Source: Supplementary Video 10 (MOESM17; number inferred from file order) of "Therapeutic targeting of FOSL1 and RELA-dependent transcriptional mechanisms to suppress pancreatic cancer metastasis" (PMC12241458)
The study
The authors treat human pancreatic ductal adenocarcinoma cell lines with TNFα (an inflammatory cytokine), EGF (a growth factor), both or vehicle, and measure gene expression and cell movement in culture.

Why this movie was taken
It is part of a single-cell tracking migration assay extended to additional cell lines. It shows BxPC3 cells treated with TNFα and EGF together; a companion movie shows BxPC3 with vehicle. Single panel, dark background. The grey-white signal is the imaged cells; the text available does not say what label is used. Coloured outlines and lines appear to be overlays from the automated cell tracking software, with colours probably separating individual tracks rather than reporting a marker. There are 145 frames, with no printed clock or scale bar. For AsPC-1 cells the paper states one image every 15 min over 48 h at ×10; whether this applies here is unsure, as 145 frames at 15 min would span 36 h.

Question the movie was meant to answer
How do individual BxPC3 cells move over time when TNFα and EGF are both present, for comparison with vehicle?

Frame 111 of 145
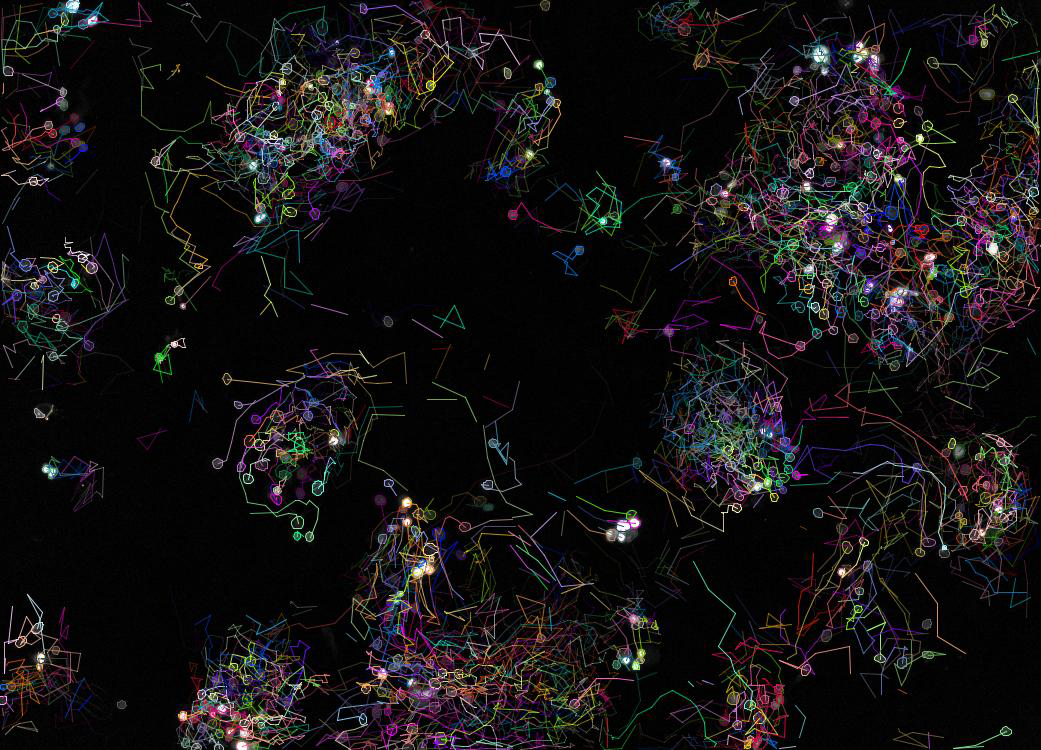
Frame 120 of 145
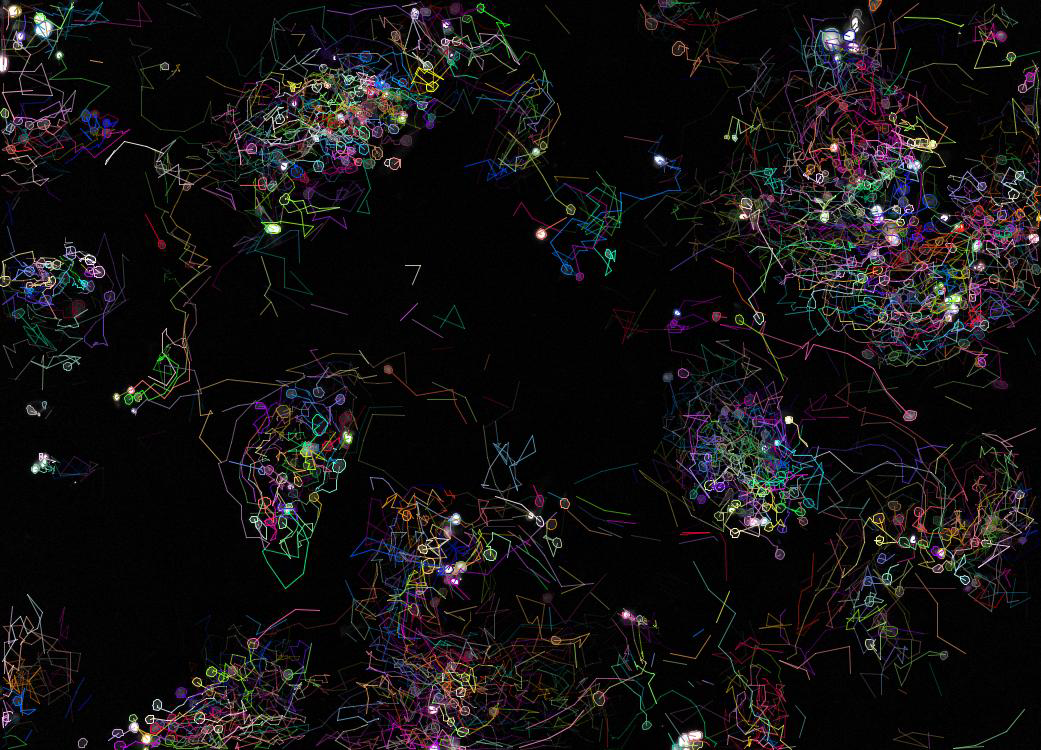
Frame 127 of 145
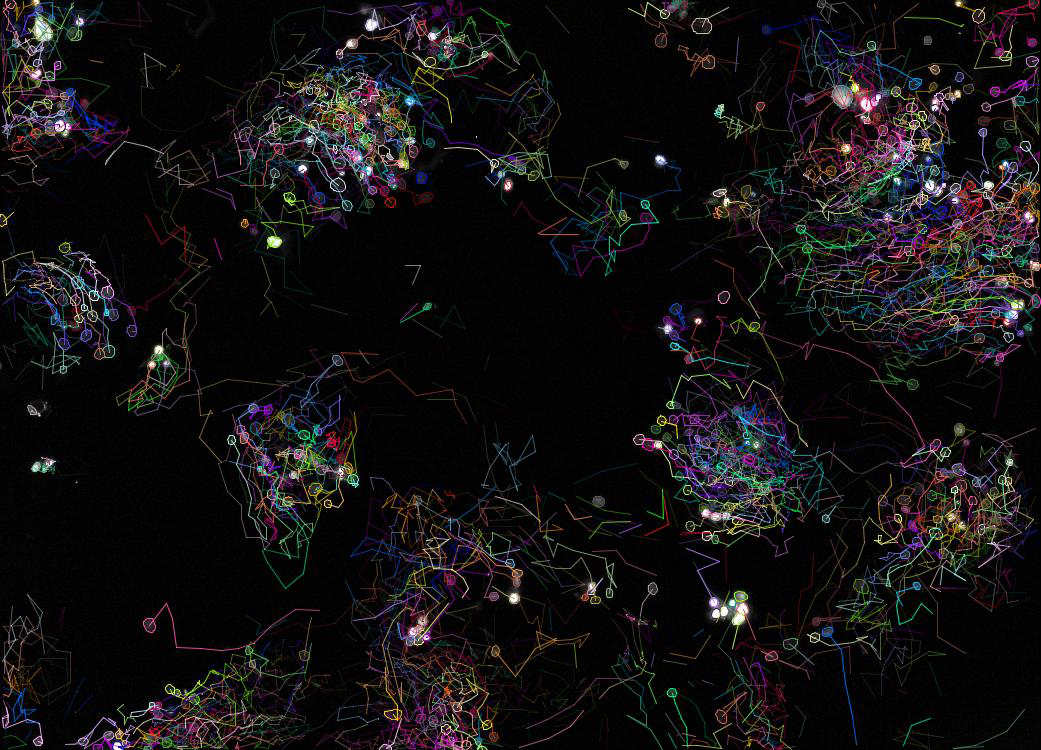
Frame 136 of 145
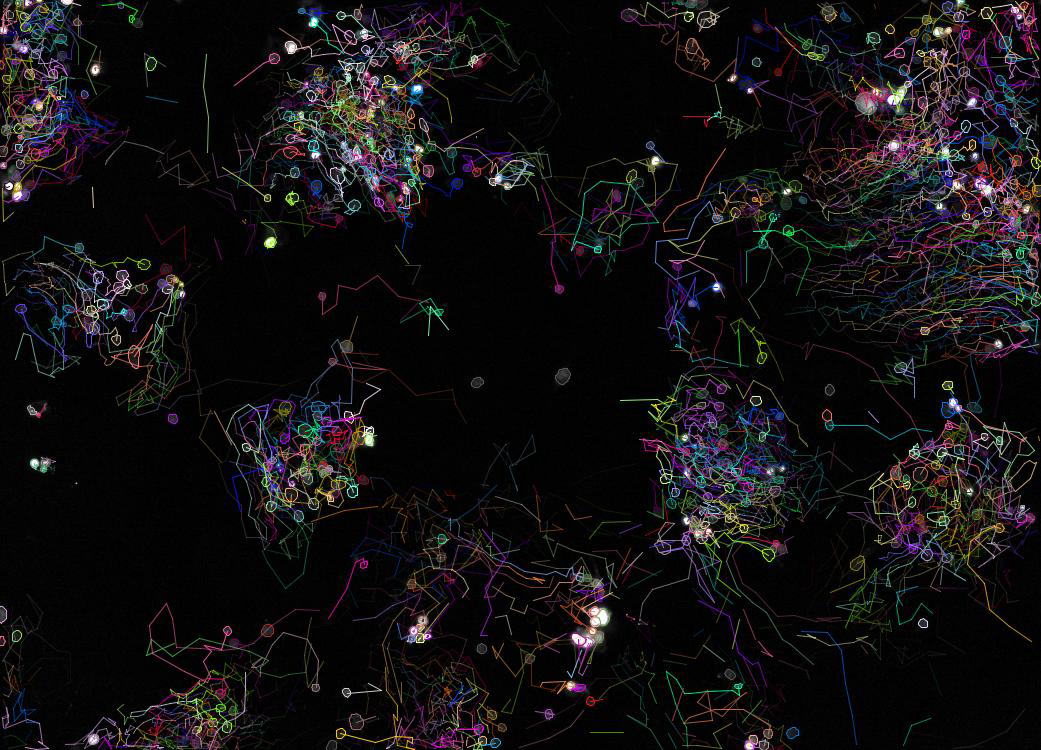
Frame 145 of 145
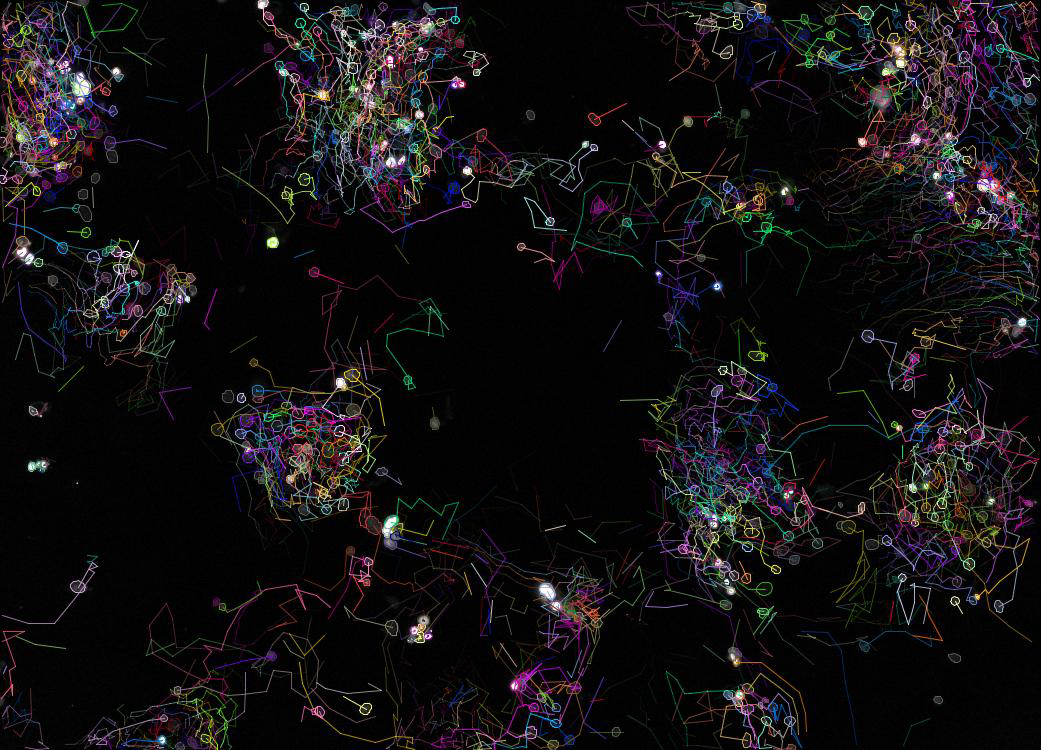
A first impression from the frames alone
Mass evacuation of a column in sequence, lower half first and upper half later. Seen: after the column bridges to the right-edge island, its lower half files sideways on long, nearly parallel tracks (about frames 116-127), then the upper half follows (about 128-140), leaving ground with tracks and almost no nuclei. Compact islands nearby do not shift the same way, which argues against stage drift or a flow in the medium. Inference: recruitment spreads through the group, as expected if pull or an ERK wave passes across junctions. A shared attractant beyond the edge of the view could look the same.

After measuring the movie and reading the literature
Merged cell sheet streams sideways, upper part late
In one event in one movie, two groups of treated pancreatic cancer cells joined and most of the merged sheet moved sideways, leaving bare ground, with part of its upper region speeding up about two to four hours after the lower part.

The cause of this event cannot be tested here: there is no junction marker, force map, ERK sensor or wider field, and it was timed once (1 event, 1 movie).

What is seen is a BxPC3 column, given TNFa and EGF, that joins a group near the right edge and streams right. With the overlay removed, kymographs show slanted streams of nuclei. Image correlation, which recovered a simple synthetic shift, gives 8-10 px per frame in the lower part, roughly 1 um/min on the figure's axes and 15 min interval. The lower-left box goes from 46 nuclei to one. Counts elsewhere also fall, 313 to 256, so some loss is not emptying. Other islands wander, one rightward at 2-4 px per frame, but none shares the fast flow.

The order holds only in part. Four levels, y220-310, reach half speed at frames 107-111; y190 follows at 117 and y160 at 122. Two of eight levels do not support the sequence: y130 gave 108 and y100 was unresolved. Slow motion at y140-200 is already present near frame 108, so this is partly a late speed-up. The bootstrap intervals are too narrow because bands and frames overlap. The upper half does not leave: its right side gains nuclei, 24 to 57, and keeps 46, with some arriving from the right. Motion also precedes frame 111: the left flank was moving by 92-104, and the lower-right clump moved left until about 108, then reversed.

I read this as convergence, fusion and travel as one body, with the upper part dragged through contacts (about 0.5). Pivoting fits the y130 result better, and an attractant or incoming sheet beyond the edge remains possible. The slow apparent front argues weakly against an ERK wave.

Coherent runs were more frequent with TNFa+EGF than vehicle in BxPC3 (35 of 1414 against 3 of 1161 window-times) and HPAFII (79 of 1555 against 10 of 1537), and absent in L3.6pl (0 of 1007). They overlap, come from single movies, and do not test the order.

Supplementary Fig. S2F shows this experiment only as track stills and speed boxes; the text passages read do not describe the flow. The nearest opened paper, PMC9276766, reports reversal and directed flow after identical sheets collide. What is left as new is free cancer-cell islands leaving their ground with a late speed-up across the flow: a modest new case of a known kind.

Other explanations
(a) ERK wave across junctions, about 0.1. FOR: EGF present; ERK waves known (PMC8548211, abstract only). AGAINST: front looks slow and four lower levels start together; expected wave speed was recalled, not read. Untested.
(b) Shared attractant or an incoming sheet beyond the right edge, about 0.18. FOR: top-right strip rises from 10 (f114) to 52 (f132), with some leftward entry; upper-left island also drifts right at 2-4 px/frame. AGAINST: lower-right island does not move right. Untested: field too narrow.
(c) Pivoting of the sheet, about 0.18. FOR: speed falls towards the top; upward component at f117-126; early slow motion above, and y130 onset of 108, fit a simultaneous start with unequal speed. AGAINST: y190 and y160 reach half speed 10-15 frames after y220.
(d) Stage drift, medium flow or tracker error, below 0.02: other islands do not share the flow; nuclei measured without the drawn tracks.
(e) Cell death emptying the ground, below 0.05 as main cause: streams carry nuclei out; some loss of detection is likely, since counts fall elsewhere too.

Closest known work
Nearest opened: PMC9276766 (keyword passages). Colliding identical epithelial sheets reverse velocity and then flow towards the less dense or narrower partner for 15-20 h. Same: flow and reversal after contact. Left as new: free BxPC3 islands under TNFa+EGF that leave their ground, with a late speed-up across the flow; neither was in the passages read, but the full paper was not read.
PMC4109844 (keyword passages): HGF/SF waves of acceleration and directionality move back from a wound edge, acceleration at about twice edge speed. Same: growth-factor recruitment in a sheet. Differs: wound assay; the apparent front here is slower than the cells and runs across the flow.
PMC12866692 (keyword passages): EGF-induced flocking in HaCaT and A431. Differs: no merging islands.
Not opened, abstracts only: PMC8548211 (ERK waves), PMC9943890 (rotating T84 colonies), PMC7235313 (motility wave model).

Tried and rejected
Nearest-neighbour linking: biased to small steps by track crossings; gave the lower box moving from about f108 and the upper from about f116, but underestimated speed. Colour-assisted linking: sparse, noisy bins. First correlation: hit its 7.3 px/frame limit; replaced by a wider search and bootstrap onset. Some wide-search windows gave implausible vectors where nuclei were few. Cluster followers converged on one bright clump, so late positions were not used. A front up to the top of the column was rejected: y130 and y100 do not support it. Searches on dewetting and BxPC-3 island migration found no match. The call budget ended before repeats of fusion events could be timed in other movies.

